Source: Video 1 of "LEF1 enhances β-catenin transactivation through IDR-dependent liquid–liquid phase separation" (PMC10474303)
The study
The authors ask how the transcription factor LEF1 and its partner β-catenin behave in cells when Wnt signalling is active, and whether any puncta they form behave like liquid condensates. They use imaging of cultured human cells and purified proteins.

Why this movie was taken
It is the FRAP (fluorescence recovery after photobleaching) test of puncta in a living cell. The cell co-expresses mEGFP–β-catenin (presumably the green channel) and mCherry–LEF1 (presumably the red channel), so overlap looks yellow; overexpressed β-catenin also serves to activate Wnt signalling. The cells are most likely HEK293T, used for the related experiments, but the FRAP legend does not name the line. One merged panel; the first frame is labelled "Prebleach" and the last usable one carries the clock 00:58, probably min:s. There are 50 frames; the frame interval and the bleached position are not stated. Scale bar 5 µm.

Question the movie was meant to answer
After part of the fluorescence is bleached, does the signal of each protein in the bleached area change over time, and if so how fast and how far?

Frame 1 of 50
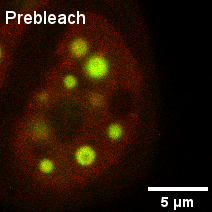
LEF1 and β-catenin are concentrated together in round bodies inside what is probably a single nucleus. From other work, LEF1 is an HMG-box protein that binds and bends DNA at Wnt target genes, and it represses them with Groucho/TLE until β-catenin, spared from degradation by Wnt signalling, enters the nucleus, binds LEF1's N-terminus and recruits coactivators. Here overexpressed β-catenin probably overwhelms the destruction complex and stands in for the Wnt signal. Similar mixed puncta form when the two are co-expressed in HEK293T cells (PMC11460698).

Before bleaching, mCherry–LEF1 also fills the surrounding nucleoplasm as a dilute pool, with darker zones that may be nucleoli. mEGFP–β-catenin is more strongly partitioned: roughly tenfold brighter in the bodies than around them, against two- to threefold for LEF1. Six sharp bodies, about 1–1.6 µm across, carry both proteins, and fainter, blurred ones probably lie above or below the focal plane. Their protein ratio varies: in the close pair at the far end, the brighter body is rich in β-catenin and its partner leans most toward LEF1. A neighbouring cell seems to hold a similar body.

Round outlines fit surface tension in a liquid, but a solid aggregate can also be round, and overexpression could favour either. Bleaching tests this: mobile molecules would refill the darkened area by internal mixing or exchange with the nucleoplasm, whereas a fixed scaffold would stay dark. Separate tags let each partner be followed independently.

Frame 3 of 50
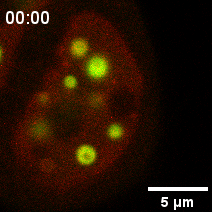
The whole of one body near the nuclear edge has lost its visible mEGFP–β-catenin and about three-quarters of its mCherry–LEF1 enrichment over the nucleoplasm, because the laser destroyed the fluorophores; the proteins themselves have presumably stayed in place. The other bodies keep both signals and serve as controls, although the larger neighbour about 3 µm away dims by roughly a tenth in β-catenin, perhaps from stray bleaching light.

Because no bright part of this body remains, internal mixing in the focal plane cannot refill it. Fluorescent molecules must enter from the nucleoplasm and swap with darkened ones inside. LEF1 has a visible dilute pool to draw on, whereas the β-catenin pool is sparse, so β-catenin may depend more on molecules released by other bodies.

A faint LEF1 disc already stands slightly above the nucleoplasm. This could be incomplete bleaching or very early exchange, and one time point cannot separate them.

The larger neighbour has a dimmer centre in every frame so far, perhaps a small vacuole or protein-poor core, so these bodies may not all be uniform inside.

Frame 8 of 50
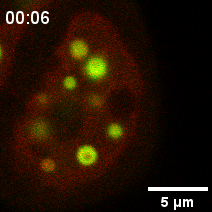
LEF1 and β-catenin both begin to exchange between the bleached body and the nucleoplasm within seconds. mCherry–LEF1 rises visibly by 1–2 s, and by 6 s the body has regained roughly two-thirds of what the bleach removed. Because the disc brightens where it was bleached and keeps its size, about 1.1 µm, fresh molecules are probably swapping with darkened ones, rather than a new body forming. This steady rise makes real exchange clear, even if some of the first faint signal was incomplete bleaching.

mEGFP–β-catenin starts just as early, brightening in every frame from the first second, but it has regained only about 30% of its loss by 6 s. The body therefore looks LEF1-dominated while unbleached bodies stay rich in β-catenin. β-catenin trails in how much has returned, not in when it starts. A scarce free pool could limit its supply, or part of it could be held more tightly inside bodies; the movie cannot yet separate these.

No bright rim precedes the centre for either protein, so incoming molecules probably mix through this small body faster than the frames resolve. The unbleached bodies are a few per cent poorer in LEF1, probably from mCherry fading during imaging, which would make its recovery look smaller.

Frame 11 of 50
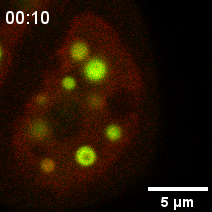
The bleached body is still trading molecules with the nucleoplasm, and both partners are slowing. LEF1's visible gain has become small: after the clear rise up to 6 s, the disc is at most slightly brighter at 10 s, with about three-quarters of its lost signal back once fading is allowed for. Slowing is expected of simple exchange, because as fluorescent LEF1 accumulates inside, more of what leaves is also fluorescent and the net gain shrinks. A slowly exchanging LEF1 fraction would look similar, so this is not yet a plateau.

β-catenin keeps rising between 6 and 10 s, to somewhat over a third of its loss. That is now a clearer gain than LEF1's, but the body remains LEF1-dominated beside its β-catenin-rich neighbours. The difference in extent persists, though its cause is still open.

The two large bodies at the nucleus's far end, separated by about 0.6 µm, stay distinct and round. Chromatin between them may keep them apart, so lack of fusion over 4 s does not argue against liquidity. The neighbour's dim core also persists, which favours a stable internal structure over noise.

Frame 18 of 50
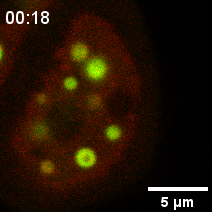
Β-catenin is now the partner whose return is easier to see, although it too is decelerating. Between 10 and 18 s the bleached body shifts modestly from LEF1-dominated toward a more even mix, as mEGFP–β-catenin climbs to about 40% of its loss while mCherry–LEF1 shows little further rise. β-catenin's return thus has two parts: a quick one in the first several seconds, overlapping LEF1's, and a slower one over tens of seconds. The body still falls well short of its β-catenin-rich neighbours, so how far recovery will go remains open. Fading of mCherry adds to the shift in ratio, but β-catenin's own signal also rises.

A single pool supplied slowly from the nucleoplasm would be expected to refill at one gradual rate, so the early quick part suggests at least two β-catenin populations, one loosely and one more tightly held. This remains a guess, since supply and binding can act together.

The neighbour keeps its dim core, where β-catenin is more depleted than LEF1. That composition leans toward the nucleoplasm's, so the core may be an enclosed nucleoplasm-like pocket, blurred by light from the shell around it. The close pair at the far end still has not fused.

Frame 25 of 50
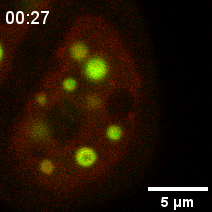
The bleached body is now changing only slowly. Between 18 and 27 s mEGFP–β-catenin gains a few per cent more, reaching close to 45% of its loss, while it stays far dimmer than in the dim-cored neighbour. LEF1 shows no further clear rise: its raw signal drifts slightly down, but unbleached bodies and the nucleoplasm fade too, and allowing for this its level is steady at about four-fifths of the loss. LEF1's fast phase seems over, and ongoing exchange between equally fluorescent pools would now be invisible. The continuing drift toward an even mix is therefore part real β-catenin gain and part mCherry fading.

The LEF1-rich member of the far pair loses roughly a tenth of its β-catenin signal, without shrinking, while its partner holds steady. A small movement of that body out of focus is the likelier cause, though a real loss cannot be excluded.

The bodies shift by only about 0.1 µm, and in different directions, so this is not simply whole-nucleus drift. Surrounding chromatin probably confines them, as it does other nuclear bodies. This would help explain why the close pair still has not fused. The neighbour's dim core persists, again favouring a stable internal pocket.

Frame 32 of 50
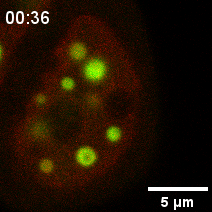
The bleached body gains little LEF1 or β-catenin between 27 and 36 s, so both recoveries are levelling off. It keeps its size but stays LEF1-weighted, and its mEGFP–β-catenin is only about half its prebleach level, far dimmer than in its dim-cored neighbour. A little over half of the β-catenin loss therefore outlasts the quick phases of both proteins. Wholesale loss of fluorescent β-catenin is an unlikely cause, because one small body was bleached and several rich ones remain. The likelier limits are very slow transfer or a fraction held inside. Strong partitioning can slow refilling, since a sparse nucleoplasmic pool must replace a large internal stock, but a quick early return that flattens near half fits a held or very slowly exchanging fraction better.

Unbleached bodies lean slightly further toward β-catenin as LEF1 signal weakens, which fits mCherry fading; allowing for it, LEF1 in the bleached body is level. The bodies still move only about 0.1 µm, and the far pair comes no closer, consistent with probable confinement by chromatin. The neighbour's dim core also persists.

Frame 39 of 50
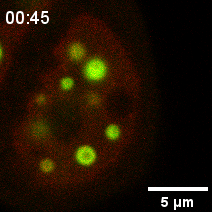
Β-catenin has nearly stopped returning to the bleached body. Between 36 and 45 s any gain is at most a percent or two, within frame-to-frame noise, and the body holds about half its prebleach mEGFP–β-catenin without changing size. LEF1 shows no further rise either, once mCherry fading is allowed for. The two partners have levelled at different heights, LEF1 with about four-fifths of its loss back and β-catenin with somewhat under half. They therefore do not return as one tightly bound, co-moving complex. This does not rule out their binding inside the body, where a shared scaffold could hold β-catenin longer than LEF1.

The far pair shifts together by up to about 0.1 µm, keeping nearly the same spacing, while both stay round. Such small jostling fits bodies held loosely in probable chromatin pockets, and says little about whether they would fuse on contact. The neighbour's dim core persists.

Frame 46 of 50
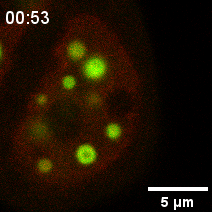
The bleached body shows no clear further gain of LEF1 or β-catenin between 45 and 53 s. β-catenin is flat within frame-to-frame flicker at about half its prebleach level, so its recovery has reached a plateau on this time scale. The body remains far poorer in mEGFP–β-catenin than its dim-cored neighbour, so a little over half of the bleached β-catenin has stayed unreplaced for nearly a minute. One minute cannot separate very slow exchange from a truly held fraction.

The bleached body drifts nearly 0.2 µm away from that neighbour, while the small body beside the far pair moves a similar distance in a different direction. Both stay round and keep their size, so they probably jostle individually in slowly shifting chromatin. Movement this small could slightly lower a recovery measured in a fixed region, but it does not explain the β-catenin deficit, which is present in the body itself. The far pair remains separate, and the neighbour's dim core persists.

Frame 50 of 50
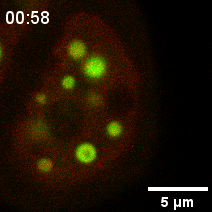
The bleached body shows no further gain of either protein between 53 and 58 s, so both recoveries end on a plateau. It finishes more LEF1-weighted than before bleaching and much poorer in mEGFP–β-catenin than its dim-cored neighbour.

Overall, LEF1 exchanges with the nucleoplasm, reaching half of its final gain in about 2 s and most of it within about 10 s, and ends near four-fifths of the bleached amount after allowing for mCherry fading of about a fifth. β-catenin also starts at once, reaches half of its final gain in about 4 s, then creeps up until roughly 30 s and stops at somewhat under half of the bleached amount. The partners differ more in how much exchanges than in how soon exchange begins. Dynamic LEF1 argues against a wholly solid aggregate, but reversible binding to a fixed scaffold could also allow exchange, and recovery after bleaching a whole body does not distinguish the two (PMC9758202). β-catenin's plateau suggests a tightly held or very slowly exchanging fraction, though its sparse outside supply may contribute. A half-body bleach would test internal mixing.

Most bodies shift by less than 0.1 µm, many in a similar direction, so slight nuclear or stage drift may add to individual jostling. The far pair never fuses, and the neighbour's dim core persists.

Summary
LEF1 binds DNA at Wnt target genes and, from other work, activates them when β-catenin joins it. In this nucleus, both proteins concentrate in round bodies about 1–1.6 µm across. mCherry–LEF1 also fills the nucleoplasm, where mEGFP–β-catenin is sparse. Overexpressed β-catenin probably stands in for the Wnt signal, and overexpression may itself favour the bodies.

The laser darkened one whole body near the nuclear edge, so fluorescent proteins had to enter from outside. Both began returning within 1–2 s. LEF1 regained about two-thirds of its loss by 6 s and levelled near four-fifths, allowing for mCherry fading of about a fifth. β-catenin regained about 30% by 6 s and 40% by 18 s, then levelled at somewhat under half from roughly 30 s to 58 s. Throughout, the body kept its size and stayed much poorer in β-catenin than most unbleached bodies. The bodies jostled by 0.1–0.2 µm, probably confined by chromatin, and none fused.

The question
The movie shows that both proteins recover, probably by exchange with the nucleoplasm. LEF1 reaches half of its final gain in about 2 s and regains about 80% of its loss (frames 3–18). β-catenin reaches half of its final gain in about 4 s, with a slower part lasting until roughly 30 s, but regains only about 45% of its loss (frames 3–32) and is flat to the end (frames 39–50). These are approximate values from one body in one cell: LEF1 is noisy and fading, and the display scaling is unknown.

Exchange of LEF1 fits a liquid condensate, but also reversible binding to a fixed scaffold; other work finds that conventional FRAP does not separate these, whereas half-bleaching does (PMC9758202). The whole body was bleached, so internal mixing was not tested. β-catenin's plateau suggests a tightly held or very slowly exchanging fraction, with scarce supply perhaps contributing.

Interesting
1. One unbleached body keeps a dim core from before bleaching to 58 s, more depleted in β-catenin than in LEF1. It could be a nucleoplasm-like pocket or a core of RNA, DNA or another protein. I am confident that the dimness persists, but not of its cause. Z-stacks at super-resolution with RNA and DNA dyes would test this.

2. Bodies in one nucleus differ in their LEF1-to-β-catenin ratio: in the far pair, the brighter body is richer in β-catenin than its partner (frame 1). The partner's β-catenin signal also dips by about a fifth near 30 s and largely returns by 58 s, probably by moving in and out of focus, though a real change is possible. If the ratios are real, bodies may not be at equilibrium, or may hold different DNA or partners. My confidence is moderate, because focus and display saturation alter the apparent ratio. Calibrated two-channel z-stacks and DNA FISH for Wnt targets would test this.

3. This close pair stays apart for the whole movie despite a gap of about 0.6 µm. In the study's Video 2, isolated droplets, presumably of purified protein, merge once they touch, so lack of contact may be what prevents fusion here. Chromatin may hold the bodies apart; simulations of nucleoli predict that it slows coalescence (PMC8613291). I am sure they do not fuse here, but unsure why, and one minute is short. Longer imaging with labelled chromatin, or pushing bodies together optogenetically, would test this.

